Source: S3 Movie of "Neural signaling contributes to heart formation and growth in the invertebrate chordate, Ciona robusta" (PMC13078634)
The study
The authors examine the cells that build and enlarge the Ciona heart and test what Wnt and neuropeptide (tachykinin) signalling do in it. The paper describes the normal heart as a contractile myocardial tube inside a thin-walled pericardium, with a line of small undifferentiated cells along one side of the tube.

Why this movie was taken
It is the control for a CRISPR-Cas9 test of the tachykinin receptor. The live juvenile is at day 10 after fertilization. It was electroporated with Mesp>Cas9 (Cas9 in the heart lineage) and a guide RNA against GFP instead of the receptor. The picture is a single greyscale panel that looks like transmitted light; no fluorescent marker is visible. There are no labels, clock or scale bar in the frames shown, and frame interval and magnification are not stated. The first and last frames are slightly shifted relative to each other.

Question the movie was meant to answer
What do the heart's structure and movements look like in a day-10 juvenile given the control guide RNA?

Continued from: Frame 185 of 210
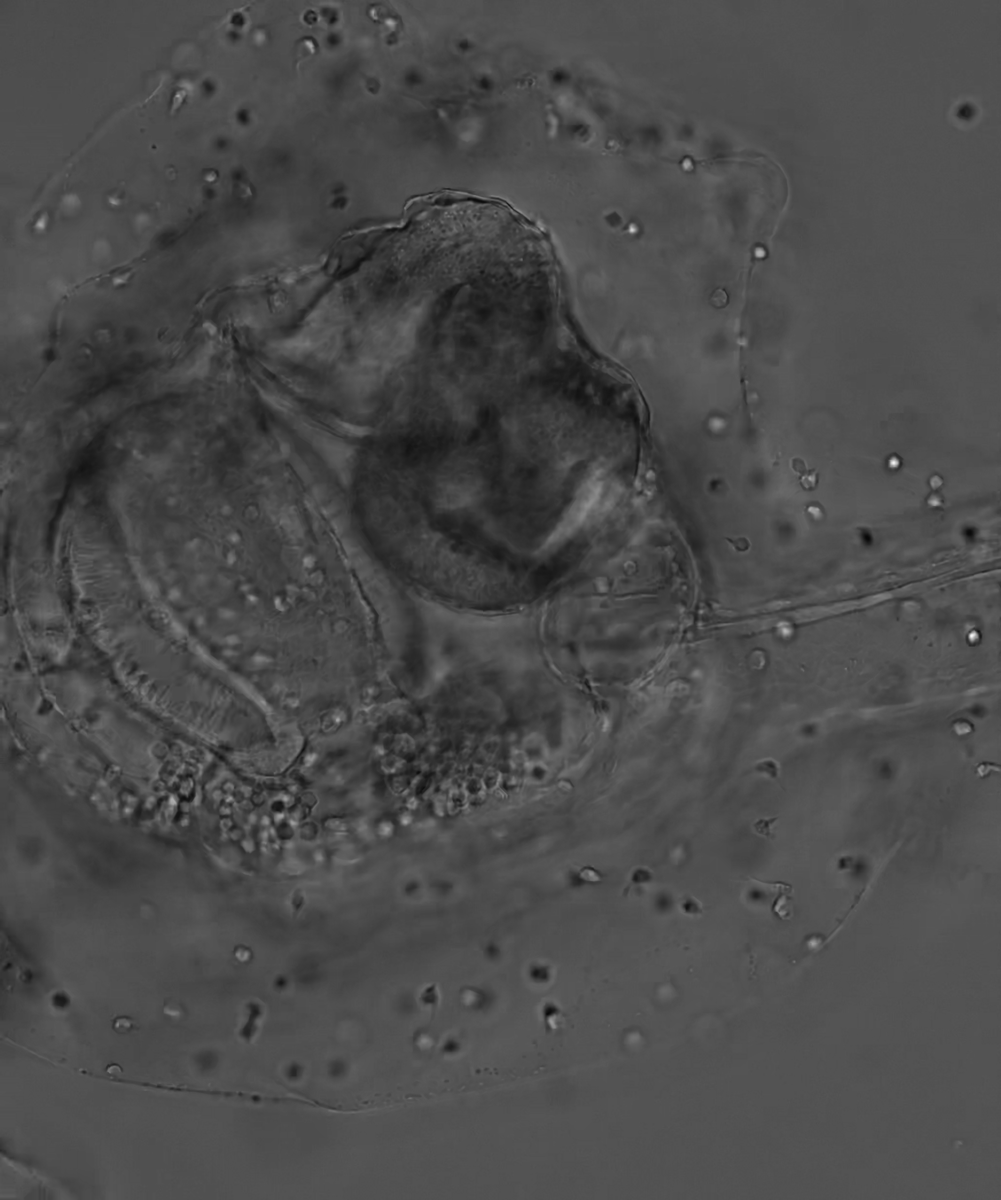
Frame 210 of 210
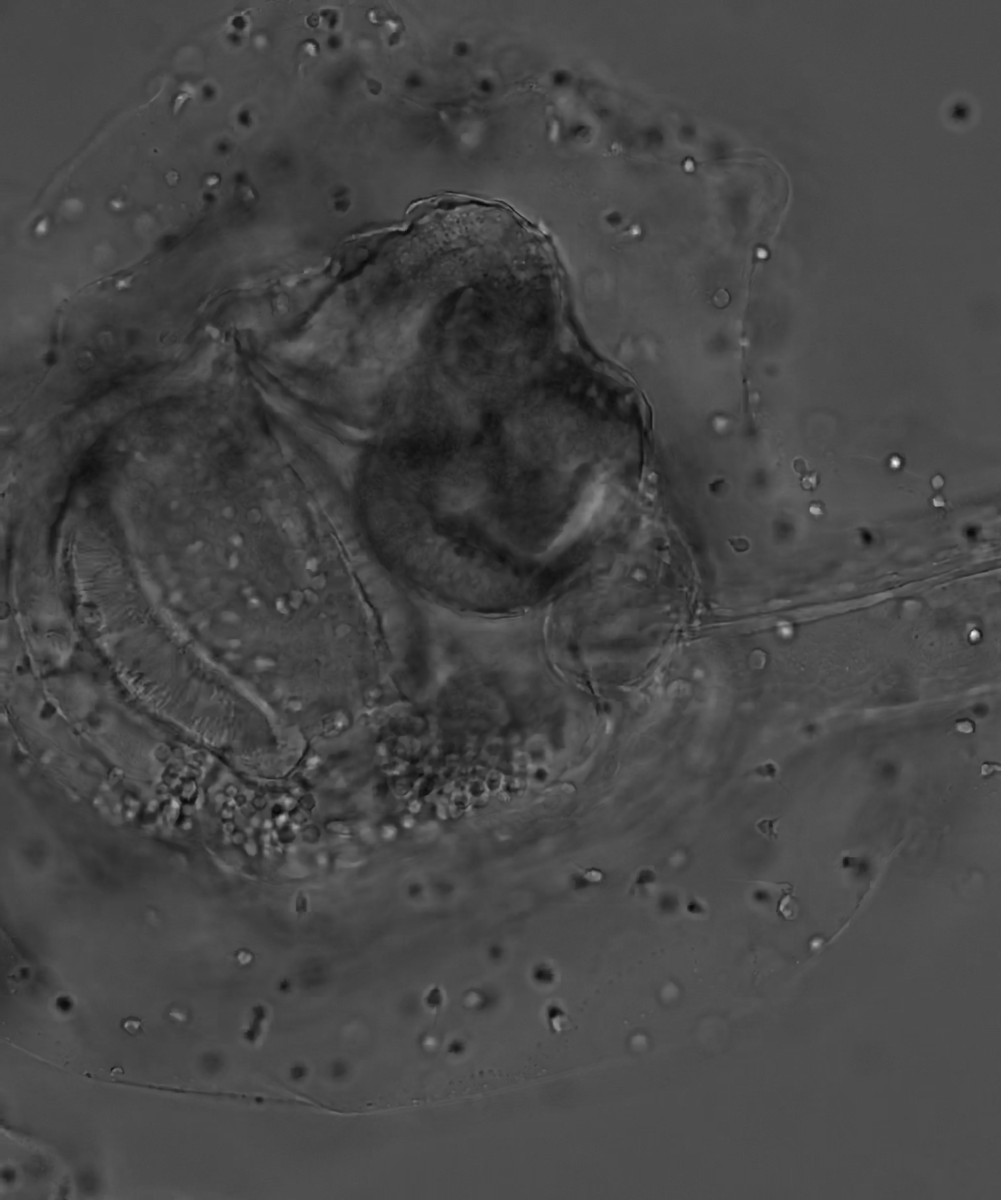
The heart stays stopped for most of this interval, then starts again, probably in the opposite direction. The relaxed tube holds its rounded, flat-edged form almost motionless for about sixteen more frames, making an arrest of about twenty, while the endostyle and pharynx keep flickering. Movement then begins at the stomach end, where folds appear while the lower rim is still at rest; the middle and lower rim follow two to three frames later. In every earlier restart the lower rim and middle led and the stomach end followed. A stop and then a restart from the other end is what periodic heart reversal looks like; in tunicates generally reversals come every one to three minutes (PMC5160921). Only about one and a half new beats are recorded, so the new direction is likely but not proven.

Small bodies stay put beside the flat edge throughout the arrest and shift only when beating resumes, so their movement depends on contraction.

In the last frame the flat edge is gone and the stomach end is folded as a second new beat begins. The lower pericardium keeps its outline, so there is no lasting dilation or collapse. Tunic cells below the stalk change little. The undifferentiated cell line is not resolved.

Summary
The heart of this control juvenile is probably the thin-walled chamber between the stomach and the stalk base. A myocardial tube deforms inside a pericardium whose lower outline stays steady. In *Ciona*, obliquely wound myofibrils in a single myoepithelial layer shorten in sequence, driving blood in waves that periodically reverse.

Each beat runs from a relaxed, rounded tube with a flat edge toward the stomach (frames 32, 61–64) through pleats (114) and a deep arc (4, 158) back to rest (159). Beats come every 4.5 frames at first and every 5.5 by frames 131–166. Change starts away from the stomach and reaches the stomach end last, so the wave probably runs toward the stomach. The heart misses a beat at about 61–64 and again at 90–93, stops at about 167–176, beats once at 177–182, and stops again until 201. When it restarts at 202, the stomach end moves first, probably a reversal. There is no lasting dilation or collapse. Endostyle and pharynx keep flickering through the stops. Times are frame numbers because the interval is unknown.

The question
Largely answered. The control heart looks like a deformable tube inside a smooth, rounded pericardium. It contracts rhythmically, relaxes fully, pauses, and probably reverses. Frames 61–64 and 183–201 show the resting form, 155–159 most of a beat, 177–182 an isolated beat, and 202–210 the restart with the opposite order.

The rate in beats per second is unknown without a frame interval, net blood flow is not shown, and the new direction rests on about one and a half beats in one focal plane. The undifferentiated cell line is not resolved. This one animal provides a baseline; stops like these can occur without the receptor guide, so they should not by themselves be read as a receptor defect. Editing was not verified here.

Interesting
1. The heart slows, stops for about twenty frames and restarts in the opposite order. This could be handover between pacemakers at the two ends, or a pause caused by mounting. Confidence is high in the stops and moderate in the reversal. A longer recording with labelled blood cells or calcium imaging at both ends would test it.

2. Small cells on the stomach side of the chamber reappear near the same place in successive beats (frames 134–179) and lie still during the stops. They could be pericardial cells or blood cells in a stretch with little flow. Confidence that they are retained is moderate; their identity is open. Volumetric imaging with labelled myocardium would show which side of the wall they are on, and whether the smooth space of the arc phase is lumen or pericardial fluid.

3. A tunic cell below the stalk becomes star-shaped by frame 127 and more compact by 185 while staying nearby. It could be a haemocyte-derived cell probing the matrix or responding to mounting. Shape change is fairly certain, though focus shifts contribute; identity and purpose are guesses. Membrane and actin reporters, with and without actin inhibitors, would test this.

